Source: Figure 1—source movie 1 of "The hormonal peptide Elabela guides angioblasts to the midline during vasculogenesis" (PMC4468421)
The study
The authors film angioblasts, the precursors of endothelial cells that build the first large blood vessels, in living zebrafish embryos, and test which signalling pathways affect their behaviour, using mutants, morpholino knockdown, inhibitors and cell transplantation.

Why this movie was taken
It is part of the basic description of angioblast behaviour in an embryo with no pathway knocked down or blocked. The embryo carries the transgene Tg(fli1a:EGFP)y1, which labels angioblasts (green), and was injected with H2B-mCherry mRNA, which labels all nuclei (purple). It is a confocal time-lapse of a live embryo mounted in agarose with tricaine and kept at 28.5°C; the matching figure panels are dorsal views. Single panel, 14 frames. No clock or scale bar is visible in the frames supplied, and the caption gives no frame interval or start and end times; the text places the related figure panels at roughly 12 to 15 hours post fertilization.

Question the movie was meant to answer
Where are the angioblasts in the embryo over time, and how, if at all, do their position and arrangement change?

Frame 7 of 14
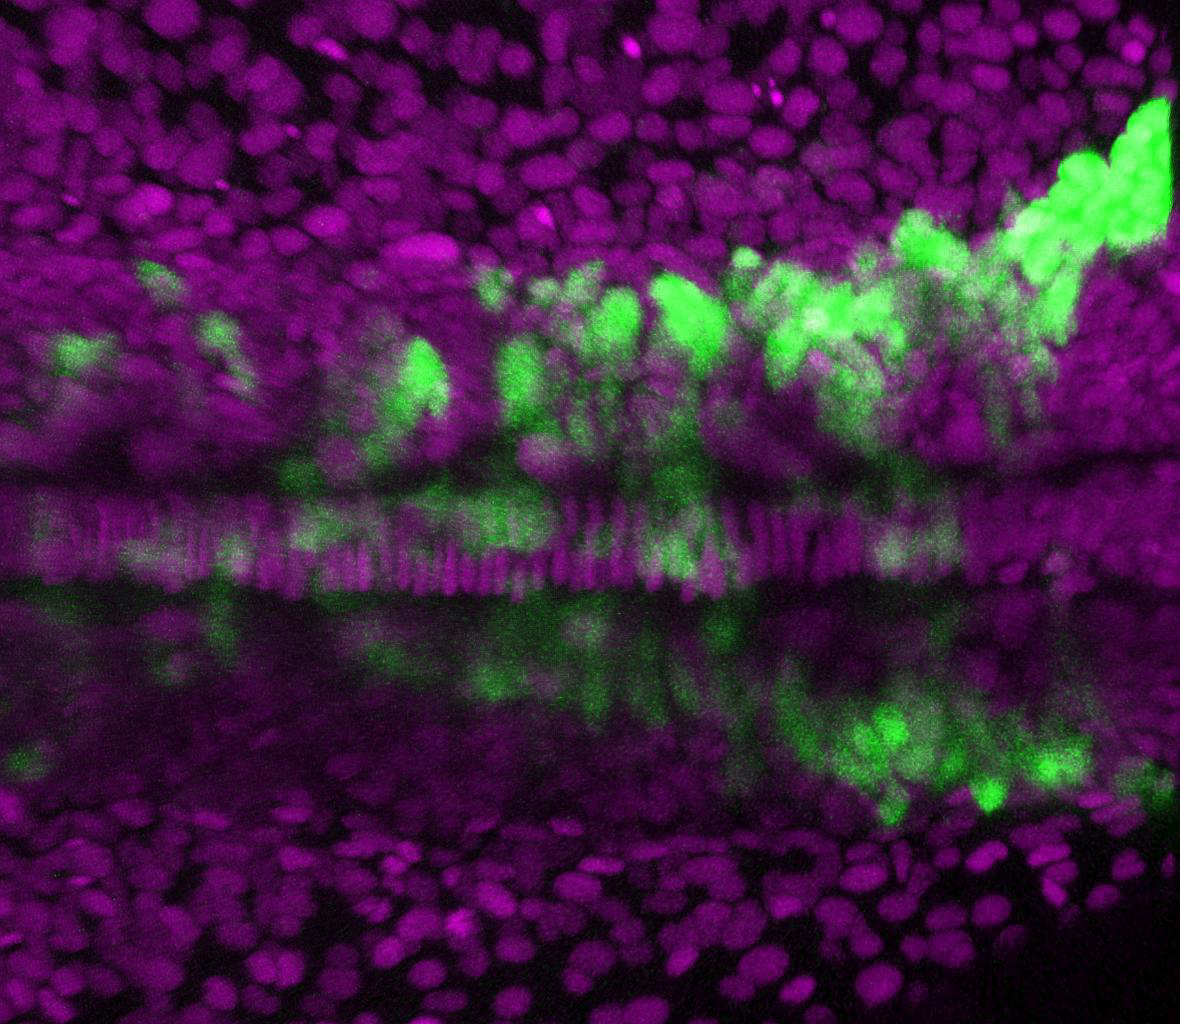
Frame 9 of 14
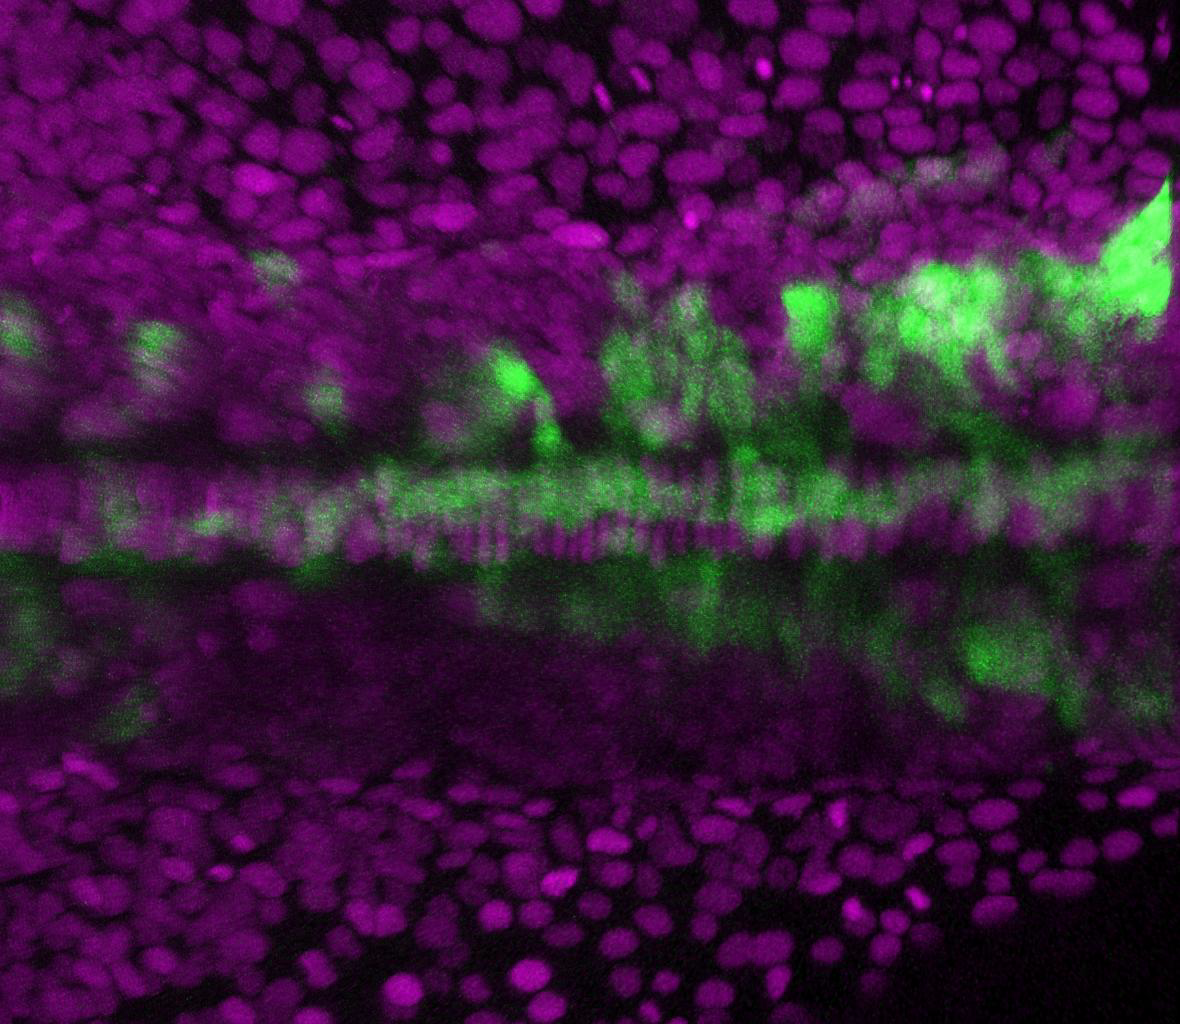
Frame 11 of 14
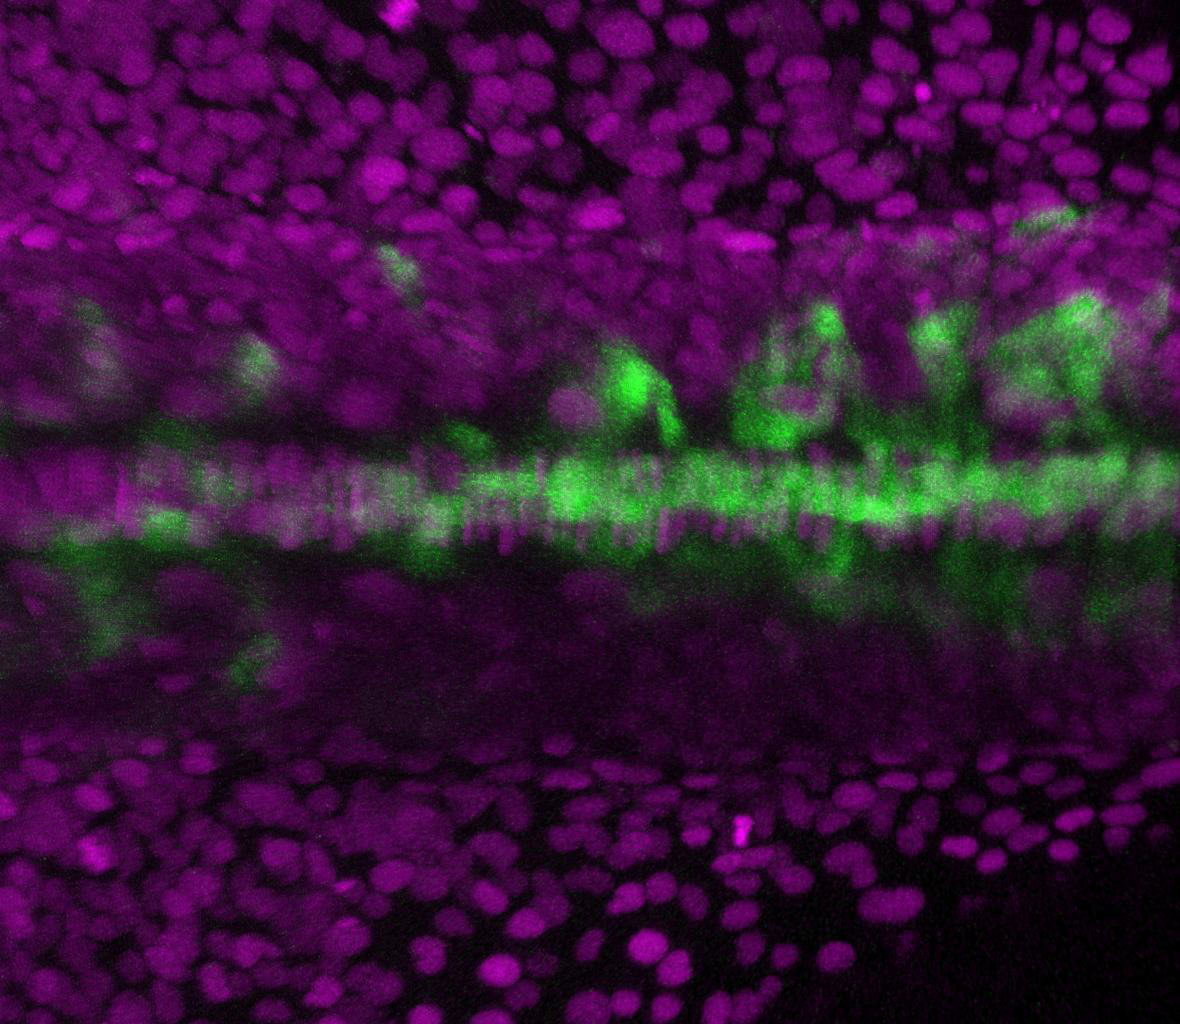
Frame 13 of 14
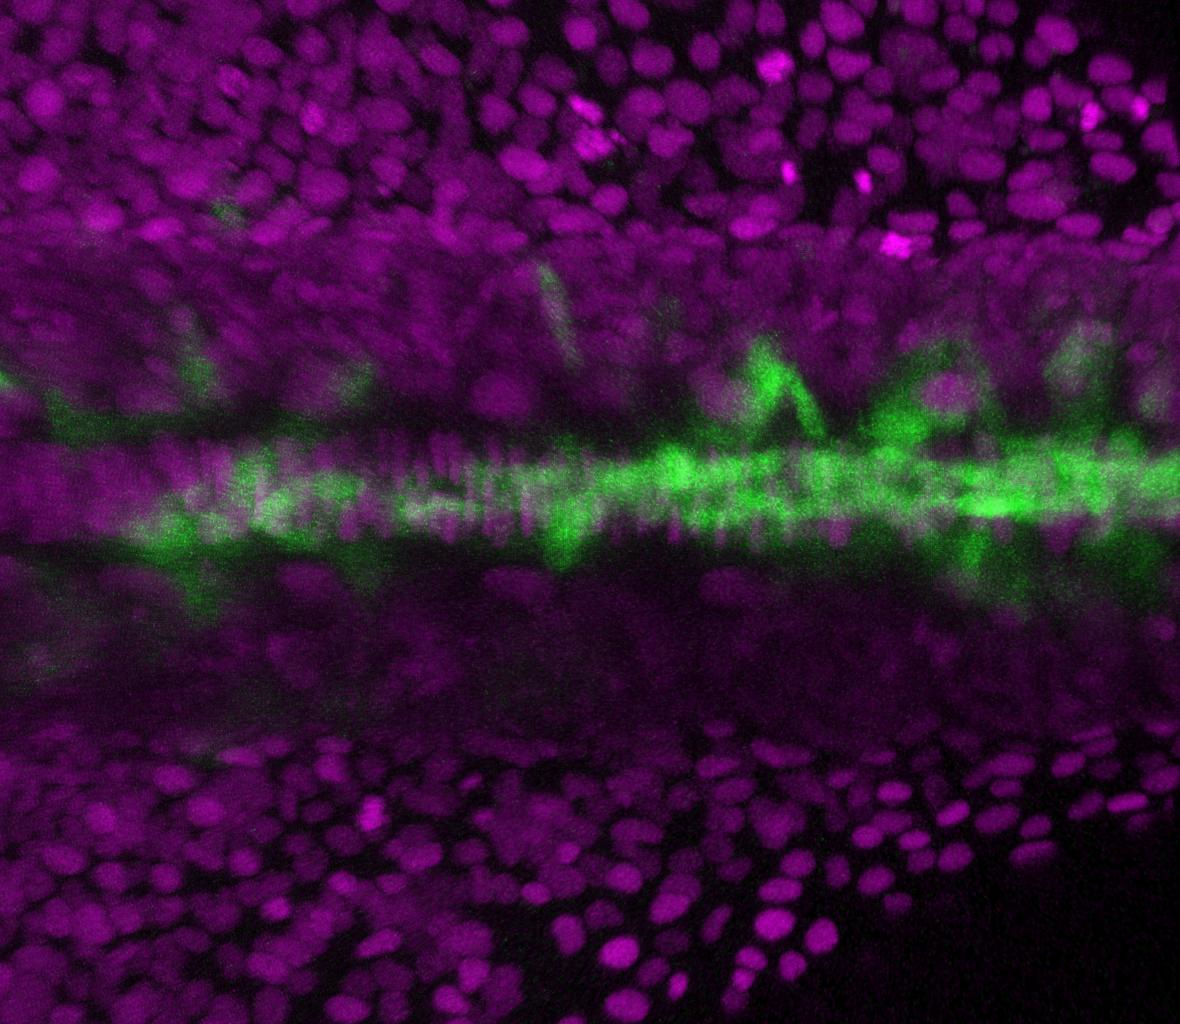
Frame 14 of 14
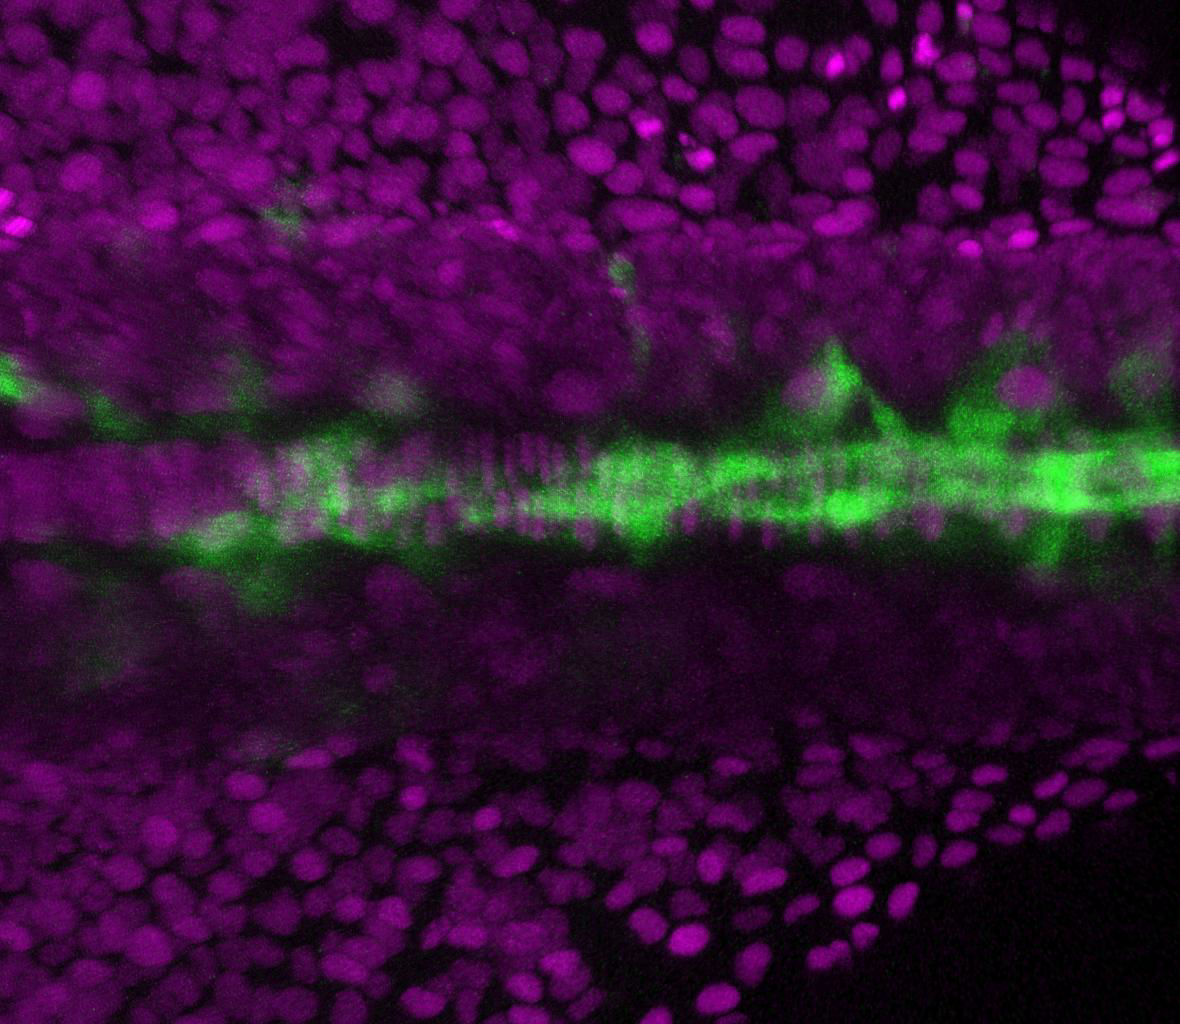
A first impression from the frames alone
Isolated angioblasts head for the midline without visible contact with the collective. Seen: two isolated cells move or stretch toward the notochord nearly perpendicular to the axis and reach the cord while keeping roughly their axial place among neighbouring tissue. Inference: cohesion with a stream or pulling by neighbours is not needed at this range. A medial cue from axial tissue, or contact guidance by the substrate, would explain it better than convergence alone. Thin or dim connecting processes could be missed.

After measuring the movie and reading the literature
Two stray vessel precursors reach the embryo's midline
Two vessel-forming cells lying outside the main streams crossed to the midline of one zebrafish embryo, but neither was clearly free of links to other labelled cells all the way, and the paper's own transplants already bear on whether the group is needed.

Angioblasts begin as two lateral streams and gather under the notochord. The first reader picked two cells that seemed to make the trip alone.

The weak point comes first: neither cell is shown to be free of contact throughout (0 of 2). The brighter-flank cell is joined to a neighbouring lone cell in frames 6-8, and by frame 9, when that link is gone, a weak link to the cord has appeared; it strengthens in frames 10-11. The dimmer-flank cell is at haze or marginally above it in frames 7-10 and clearly linked to the cord in frames 11-12. Projection and dim haze prevent a firmer answer. What can be said is that no traceable process ties either cell to a main stream in a way that would carry it medially; for the second cell only the link to the cord was measured.

The movement itself is real in 2 of 2 cells. The embryo drifts 40-70 pixels per frame, so I measured each cell against surrounding unlabelled nuclei. The first advanced 172 pixels medially and 34 axially; the second 159 and -13, or 79 medially if the last step, mixed with cord signal, is left out. A third lone cell moved only 23 pixels beyond its tissue, although its gap to the cord shrank from 216 to 157 pixels, so general narrowing contributes there. Isolated cells therefore differ: 2 of 3 tracked moved strongly.

The other wild-type movie has two sparse leading cells that reach the cord early, stretched and joined to each other, and one lone cell that stays lateral. In the receptor-knockdown movie, where lone travel should be absent, one dim lone cell still goes about 80% of the way. That counts against a simple reading; incomplete knockdown or a different cell type could explain it but was not tested.

The best account is active single-cell migration toward a midline cue, at about 0.6. The cue is untested in this movie. The paper's transplants carry more weight: wild-type angioblasts reach the midline in 81.9% of cases in receptor-depleted hosts (15 cells, 6 embryos), against 9.4% for depleted cells in normal hosts. As double receptor loss stops host migration, this suggests a travelling group is unnecessary, though contact was not examined and the authors argue only cell autonomy. Routes between somites may shape the perpendicular path.

In gastrulation the same ligand guides mesoderm only as a group. Angioblasts may differ, but that is an inference across two papers. What this movie adds is two measured paths; the finding is ordinary and mostly covered by the source.

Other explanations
1. Passive convergence: does not explain A or B relative to local nuclei, but S's gap to the cord shrank 59 px while S moved only 23 px beyond its tissue, so convergence is real there. H2B marks all depths; a thin ventral sheet could be missed. Probability 0.1 as main cause.
2. Hidden tether or pulling: A is linked to S, then to the cord, with no clean gap; B is linked from frame 11 and marginal in frames 7 and 10. Cannot explain A's early medial movement by the cord unless links lie below haze; S lags behind A, so S is unlikely to pull it medially. Probability 0.25.
3. Contact guidance between somites or along earlier cells' trails: the paper says angioblasts pass between the somites, and a faint trail lies ahead of B. Could set the perpendicular route, not the direction toward the midline; untested. About 0.5 as a contributor.
4. Drift or imaging artefact: drift is real and was subtracted. Below 0.05.

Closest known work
PMC4468421 (source, opened): nearest. Same cells and route, midline attractant, transplanted wild-type angioblasts reaching the midline in receptor-depleted hosts. Left as new: only the measured paths and link timing of two cells. PMC8863375 (opened, passages): somite maturation opens a midline cavity for angioblasts; convergence still occurs, slowed, without notochord; transplanted endothelial cells migrate along with host angioblasts; no lone-cell test in passages read. PMC9473572 (opened, passages): in gastrulation, individual wild-type mesoderm cells fail in receptor-depleted hosts because the group makes its own Toddler/Elabela gradient; same ligand and receptor, opposite dependence on the group. PMC11441982, PMC3045372 (opened, passages): nothing on isolated cells found. PMC5450312 (abstract only): endoderm moves medially at early somite stages.

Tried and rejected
Raw tracks (drift dominates). My first draft said A was link-free at frames 8-9; the numbers in a check do not support that and it is withdrawn. It also said S stays put; S's gap to the cord does shrink. Cord strips drift right faster than the flanks (60-88 px per frame), but the disc pattern may alias, so no sliding claim. Video 2 track points in frames 12-13 dropped as jumps to another process. Another bright upper cell with a process to the cord (frames 9-12) was set aside because it stays lateral. Eight literature searches found no report specifically on isolated angioblasts.

